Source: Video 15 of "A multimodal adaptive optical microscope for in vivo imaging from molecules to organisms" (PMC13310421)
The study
The authors built MOSAIC, a single microscope that switches between several imaging methods, including light-sheet, label-free, super-resolution and two-photon, and they try it on cultured cells, whole organisms and tissue.

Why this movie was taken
It is a demonstration of one of these methods, image scanning microscopy, in which a line of light is scanned across the sample through one objective. The cells are live COS-7 cells (monkey kidney, fibroblast-like) on a glass coverslip, transiently expressing EGFP-Tub1A (tubulin) and the actin marker mCherry-LifeAct. No treatment is mentioned. From the fluorophores, green should be tubulin and red-orange to white actin, but no colour key is given. The movie opens with a title card; the last frame is a single merged view of several cells. Other layouts in between cannot be excluded. Scale bar 10 µm. A printed clock, apparently h:min:s, reads 0:36:04 in the last frame; the frame interval is not stated in the text available.

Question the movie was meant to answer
What can be seen of tubulin and actin, and of any changes in them over time, in live cells imaged by this method?

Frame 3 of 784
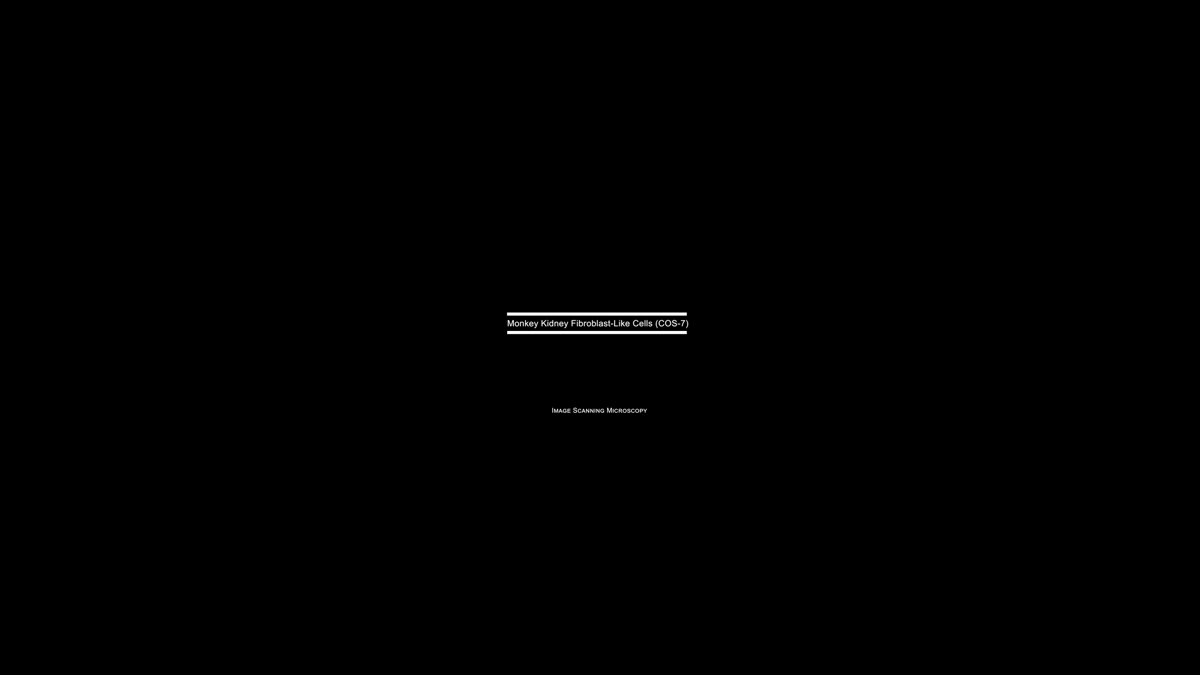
The system is the cytoskeleton of COS-7 cells, flat, fibroblast-like cells derived from monkey kidney whose thin margins suit imaging of single filaments and bundles. Two polymers are tagged. EGFP-Tub1A joins the alpha/beta-tubulin dimers that build microtubules; in cells like these, microtubules generally radiate from near the nucleus, with plus ends that grow and abruptly shrink, and serve as tracks for motor-driven transport. mCherry-LifeAct is a short peptide that binds actin filaments, so it should report stress fibres, which myosin II contracts against adhesions to the glass, and the branched network that pushes out lamellipodia and ruffles at the edge. The two systems are coupled: actin flowing back from the edge can bend and sweep microtubules, while microtubules influence adhesion turnover and contractility.

With no treatment mentioned, the movie should probe spontaneous remodelling over tens of minutes. Because expression is transient, brightness will probably differ between cells through plasmid dose, unpolymerised tubulin will add a diffuse haze, and strong LifeAct expression can itself alter actin dynamics.

No cell is visible yet: this frame is a title card naming the COS-7 cells and image scanning microscopy, so the starting state of either network cannot be judged.

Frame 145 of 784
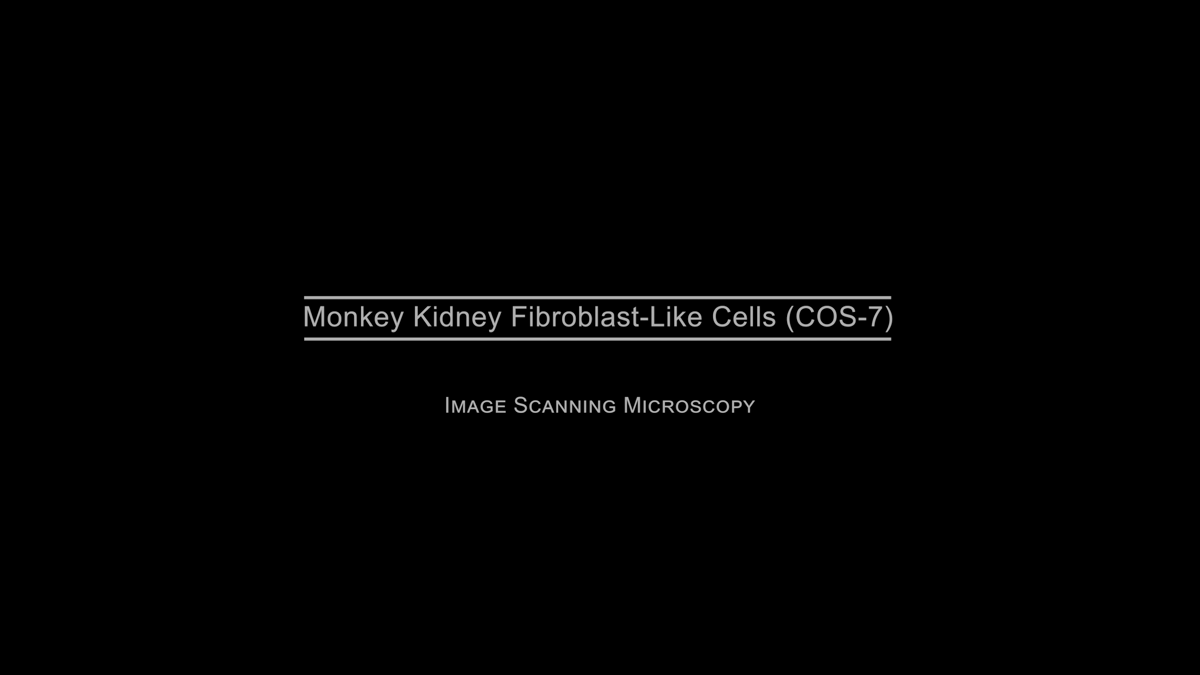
The COS-7 cells have still not come into view, so nothing can be said yet about their microtubules or actin: the title card is only fading, no printed clock has appeared, and these frames count no biological time.

When the cells do appear, the two networks should be read on different timescales. In other cultured mammalian cells, microtubule plus ends typically grow at roughly 0.1 to 0.3 µm per second and shrink faster, so a single end can cross a thin cell margin within a minute or two. Lamellipodial actin also turns over in about a minute, whereas stress fibres usually persist for many minutes. If the sampling interval proves to be tens of seconds or longer, a microtubule seen in one place and gone from the next image could have shrunk, bent or been carried sideways, and only slower reorganisation, such as edge advance or stress-fibre rearrangement, could be followed with confidence.

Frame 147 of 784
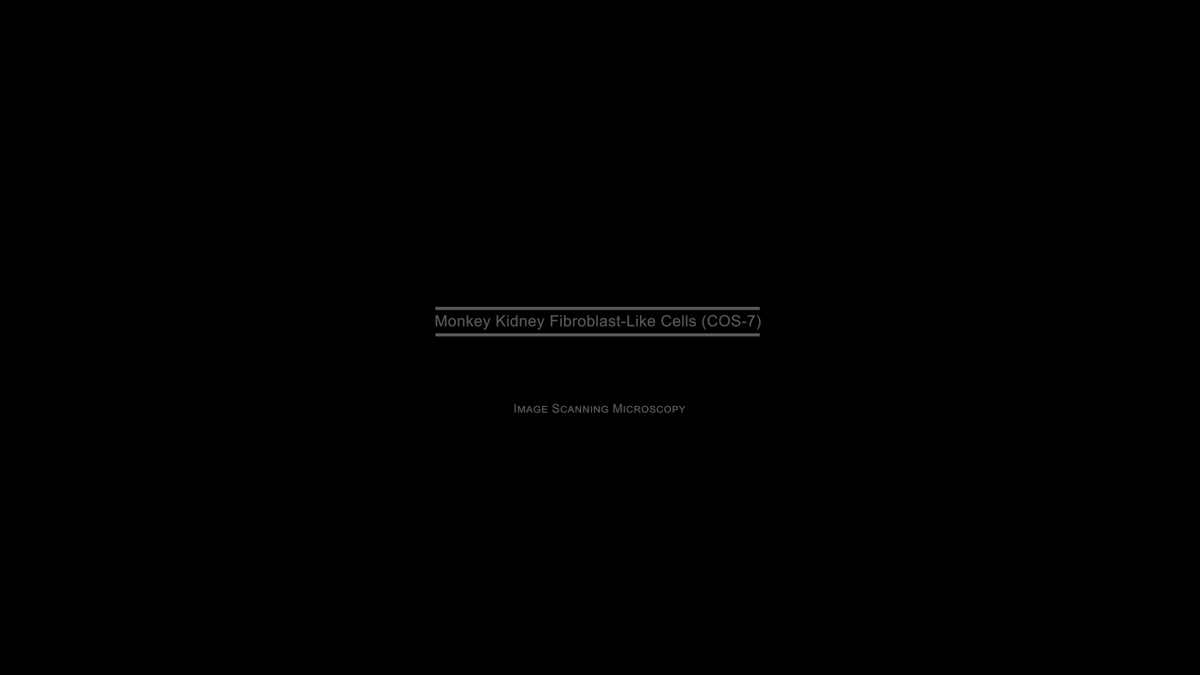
The COS-7 cells are still out of view, so this interval shows nothing of how their microtubules or actin behave: only the title card is dimming further, even the brightened image holds no cell outline or filament, and no clock has started.

The first cell image will therefore set the baseline. It will be a snapshot of networks already at work rather than the start of a response, since no treatment is mentioned. The most useful things to establish in it are which cells carry both markers, whether EGFP-tubulin resolves into separate microtubules at the thin margins or stays a haze of unpolymerised dimers, and whether LifeAct marks mainly stress fibres or a protrusive edge. Those features would suggest whether a cell is probably spread and anchored or actively extending, though only later frames could confirm it.

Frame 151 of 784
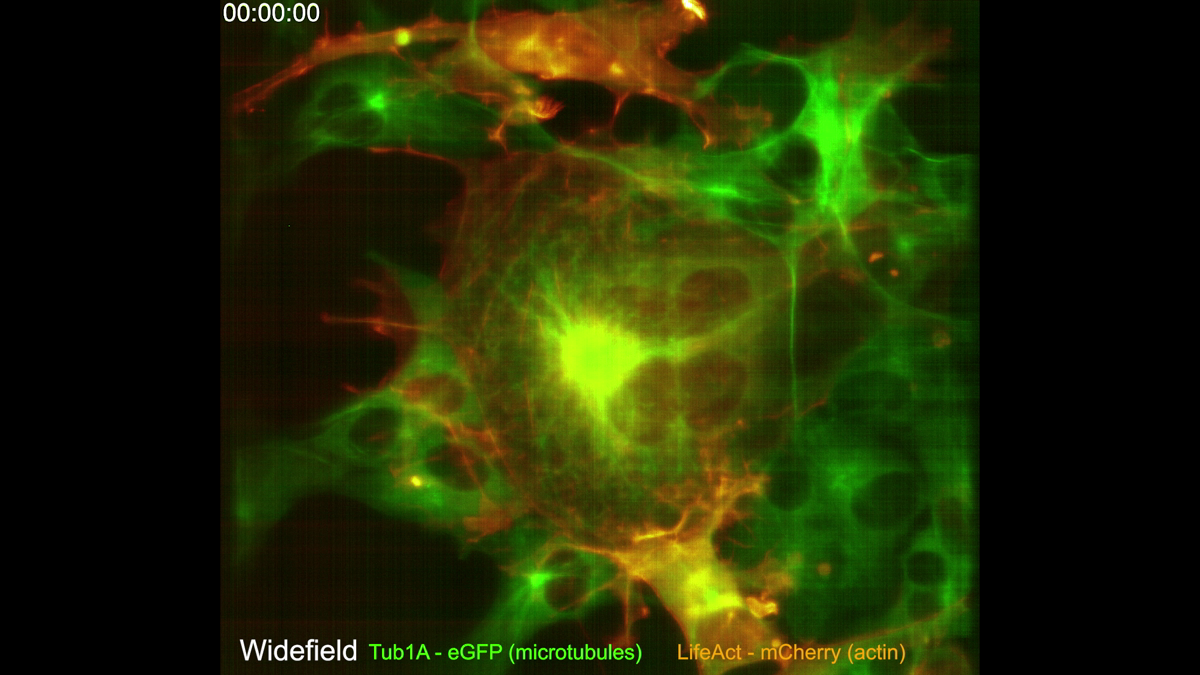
The COS-7 cells come into view at clock zero with both networks already built, and the printed key confirms tubulin and LifeAct. A very large, flat central cell organises its microtubules around one intense hub, from which tubulin fibres fan outward. Several oval areas beside the hub exclude tubulin and are probably nuclei. If they all belong to this cell, it is multinucleate, perhaps after failed division or fusion, and the hub could be clustered centrosomes. This is a widefield view, so out-of-focus light from thicker cytoplasm and unpolymerised tubulin also adds to the hub's glow.

Neighbours carry the markers in very different ratios, as expected of transient transfection: some are mainly tubulin-bright, while one above is LifeAct-rich. LifeAct marks thin spikes reaching into cell-free space, either filopodia or retraction fibres, and dense folds where cells meet below the central cell. Stress fibres are not prominent. One image cannot show whether any edge is advancing.

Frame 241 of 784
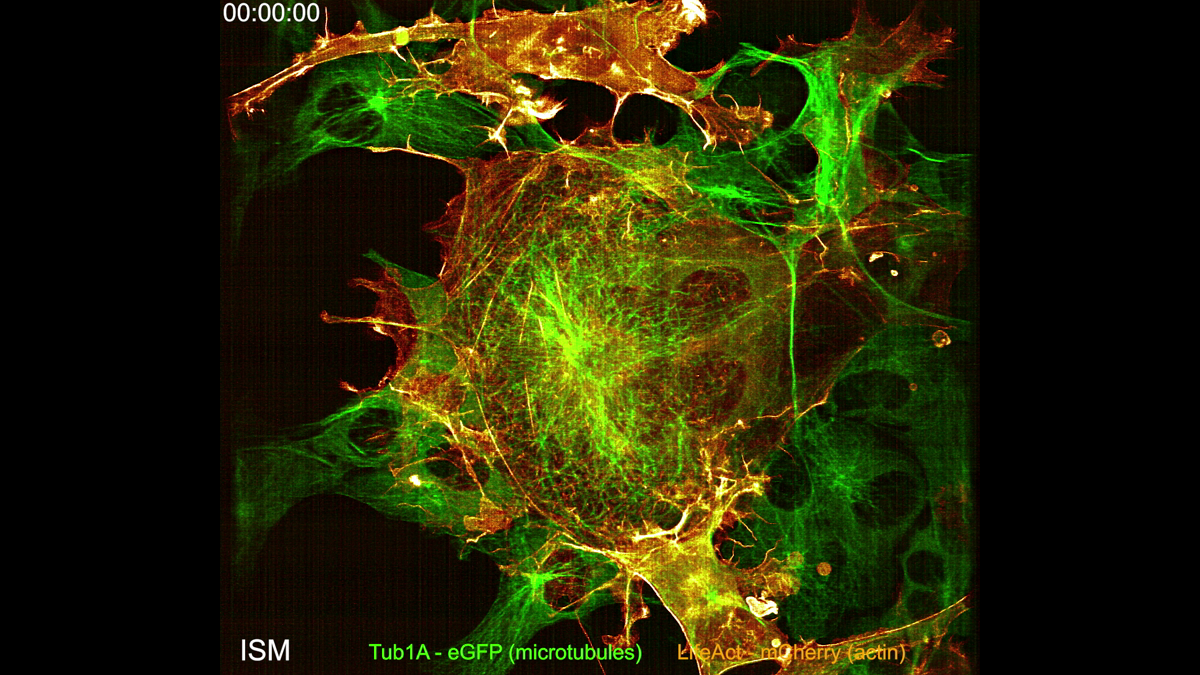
The COS-7 cells have not changed: the clock still reads zero, and the same moment is now shown by image scanning microscopy, which suppresses out-of-focus haze. In the central cell, the apparently solid hub gives way to a dense, elongated zone of microtubules. Individual fibres or small bundles spread from it, many of them wavy toward the periphery. Much of the hub's glow was therefore probably thick cytoplasm and overlapping filaments. A centrosomal organising region still fits, but clustered centrosomes cannot be confirmed.

My earlier remark that stress fibres were not prominent needs correcting: LifeAct now shows straight, roughly parallel bundles behind the upper-left margin and several long ones beside the microtubule-rich zone. They are probably contractile and anchored to the glass. Actin also lines the concave borders of gaps between the upper cells, as expected for edges under tension between adhesions, although a static image cannot measure force.

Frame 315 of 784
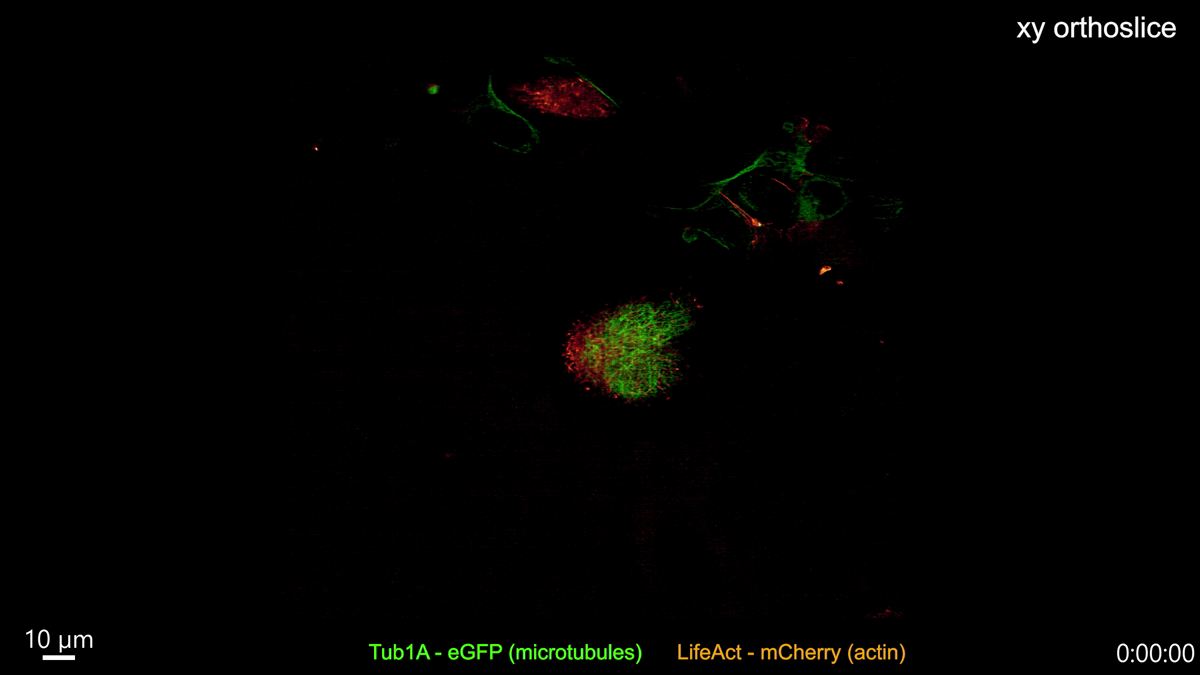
The COS-7 cells have not disassembled their networks. The clock still reads zero, and the view is now a single xy optical section, so structures at other heights drop out. Because the spread margins, stress fibres and junctional folds are absent, this plane probably lies well above the glass, cutting only the thickest parts of the cells.

In the central cell, a fine, criss-crossing microtubule mesh fills a small island near the former hub, without an obvious single focus at this height. This suggests that the hub seen earlier partly reflected layers of microtubules stacked in depth. My description of this cell as "very flat" therefore needs qualifying: it is broadly spread but has a raised centre.

LifeAct labels short dots around that island, densest along one side, and across a patch of the LifeAct-rich cell above. These are probably microvilli or tiny ruffles on the upper surface, though actin puncta just beneath the membrane could look similar. In the neighbour to the upper right, microtubules curve around dark ovals, probably nuclei.

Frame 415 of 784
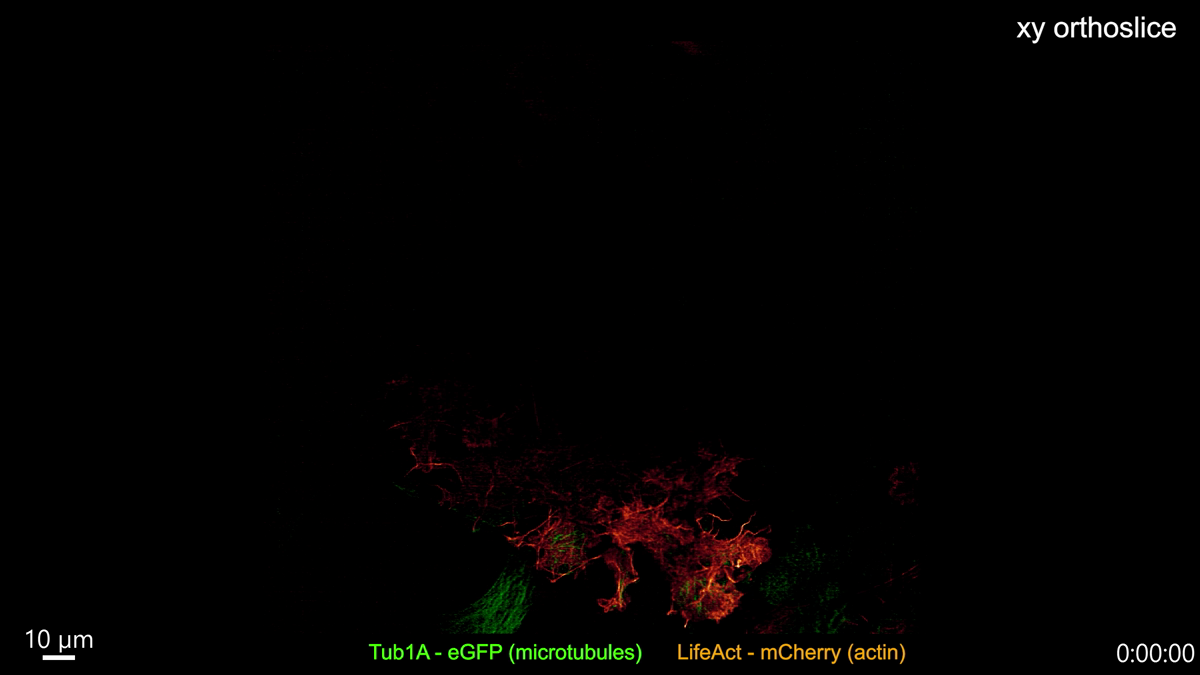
The COS-7 cells have not moved or lost their networks. The clock stays at zero while the optical section descends, probably toward the glass. It leaves the upper cells first and now cuts only the lower ones, so the cell layer is probably tilted to this plane.

On the way down, the central cell shows four nuclear lobes with nucleoli and no actin-lined border between them. Thin tubulin lines, probably microtubules in narrow clefts, separate the two lobes beside the hub from the two behind. The two beside the hub join at a narrow neck in middle sections, so three nuclei fit as well as four. Microtubules are densest on this side and fill the notch between the joined lobes, so the hub is a real juxtanuclear concentration. Faint LifeAct signal inside the nuclei is probably unbound peptide.

Lower down, straight LifeAct bundles appear beside the nuclei, as expected for basal stress fibres, with a fine actin meshwork beneath them. At the left border, a LifeAct-rich sheet continuous with the central cell runs under its tubulin-bright neighbours, so this cell has probably spread beneath them. The lowest cells show spiky, branching actin, probably adhesive protrusions or retraction fibres.

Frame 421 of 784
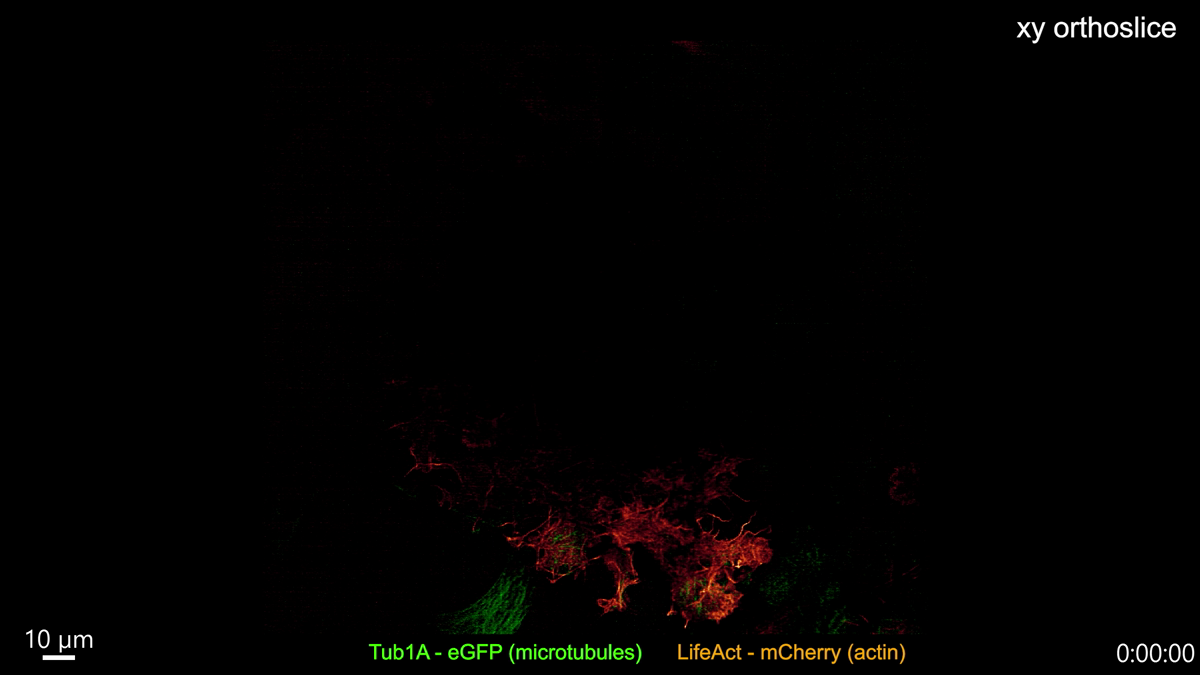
The COS-7 cells show no biological change here: the clock still reads zero, and the same actin spikes and microtubule arrays stay in place. Their slight dimming is a display or section change, not loss of polymer.

This plane does show how the two networks divide the space in the lowest cells. In two LifeAct-rich patches, short microtubules occupy the interior while actin forms a surrounding mesh and extends into curved, branching spikes, most of which contain no detectable tubulin. That fits filopodia or retraction fibres, which are built on actin bundles and usually lack microtubules. One thicker process does contain a thin tubulin streak, so microtubules probably enter the wider extensions, where they could support transport. The adjacent tubulin-bright cell has nearly parallel microtubules but almost no LifeAct signal, which probably reflects low marker expression rather than absence of actin. Whether any spike is extending or retracting still needs later time points.

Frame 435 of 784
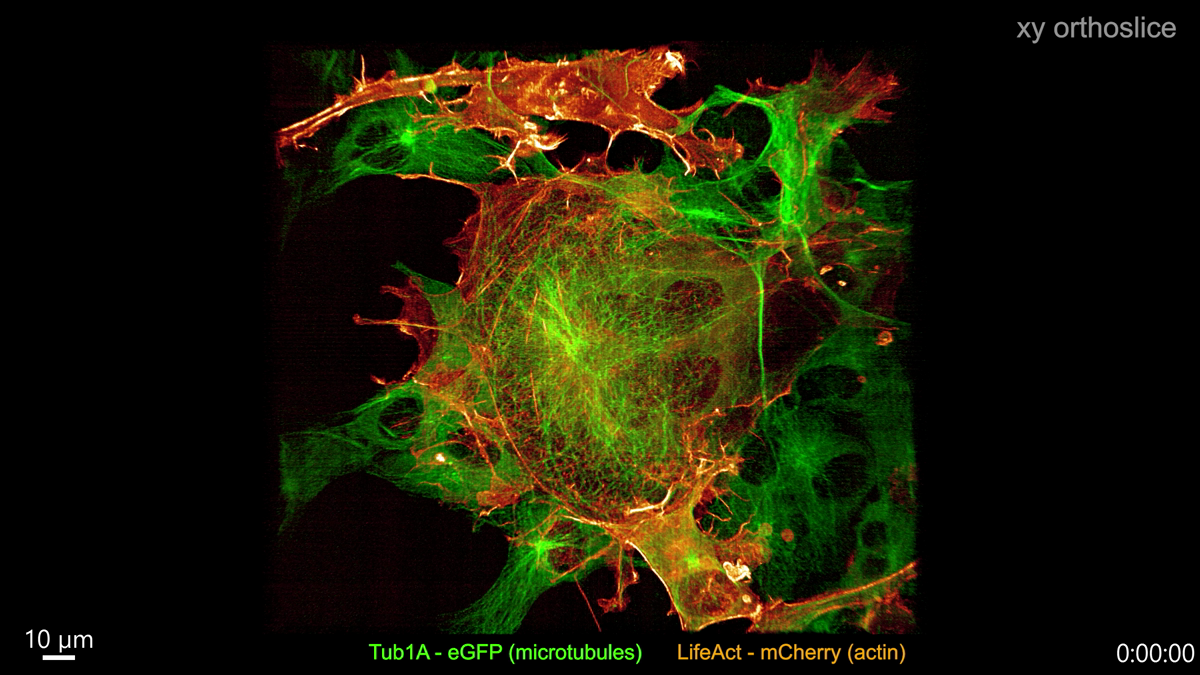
The COS-7 cells have not rebuilt anything: the clock still reads zero, and the whole networks reappear at once because the single section has given way to what looks like a projection through depth. Every cell therefore enters the coming sequence with the layout seen before.

Several neighbours, including those at the upper left and below the central cell, gather microtubules at one compact focus, often beside a dark nuclear oval, as expected for a centrosome. The central cell instead has an elongated dense zone, which fits several organising centres in a multinucleate cell, though centrosomes are unlabelled. A straight tubulin cable descends from the upper-right cells past its right side, probably a thin process stiffened by bundled microtubules.

My reading of the lowest actin patches needs narrowing: they were slices through broader cells, so some spikes may be basal bundles rather than free filopodia. Overlap here does not prove contact between actin and microtubules.

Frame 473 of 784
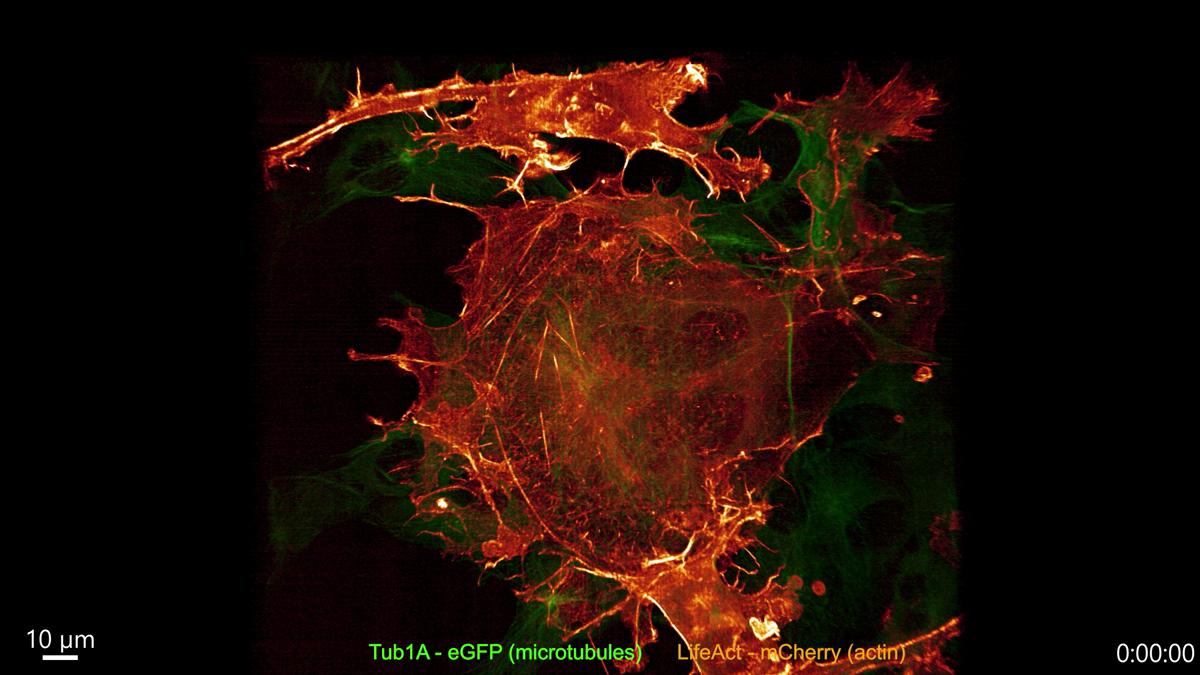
The COS-7 cells have not lost their microtubules: the clock still reads zero, and EGFP-tubulin dims in every cell together while LifeAct structures stay in place, so the tubulin display is being faded out. Real depolymerisation would take time and would probably alter cell shape or actin as well.

With tubulin reduced, the central cell's actin separates into distinct arrays. Several straight bundles lie within the microtubule-dense zone and end well short of the cell edge, as ventral stress fibres anchored at both ends would. Finer parallel bundles run behind the upper-left margin, and a long curved cable follows the lower-left border, where it could carry tension around the cell. Dots and short filaments scattered between them, including over the nuclei, fit the upper-surface microvilli suggested earlier, although a projection would also collect basal puncta.

The straight tubulin process on the right has little LifeAct signal, consistent with microtubule support, but low marker expression could also explain this.

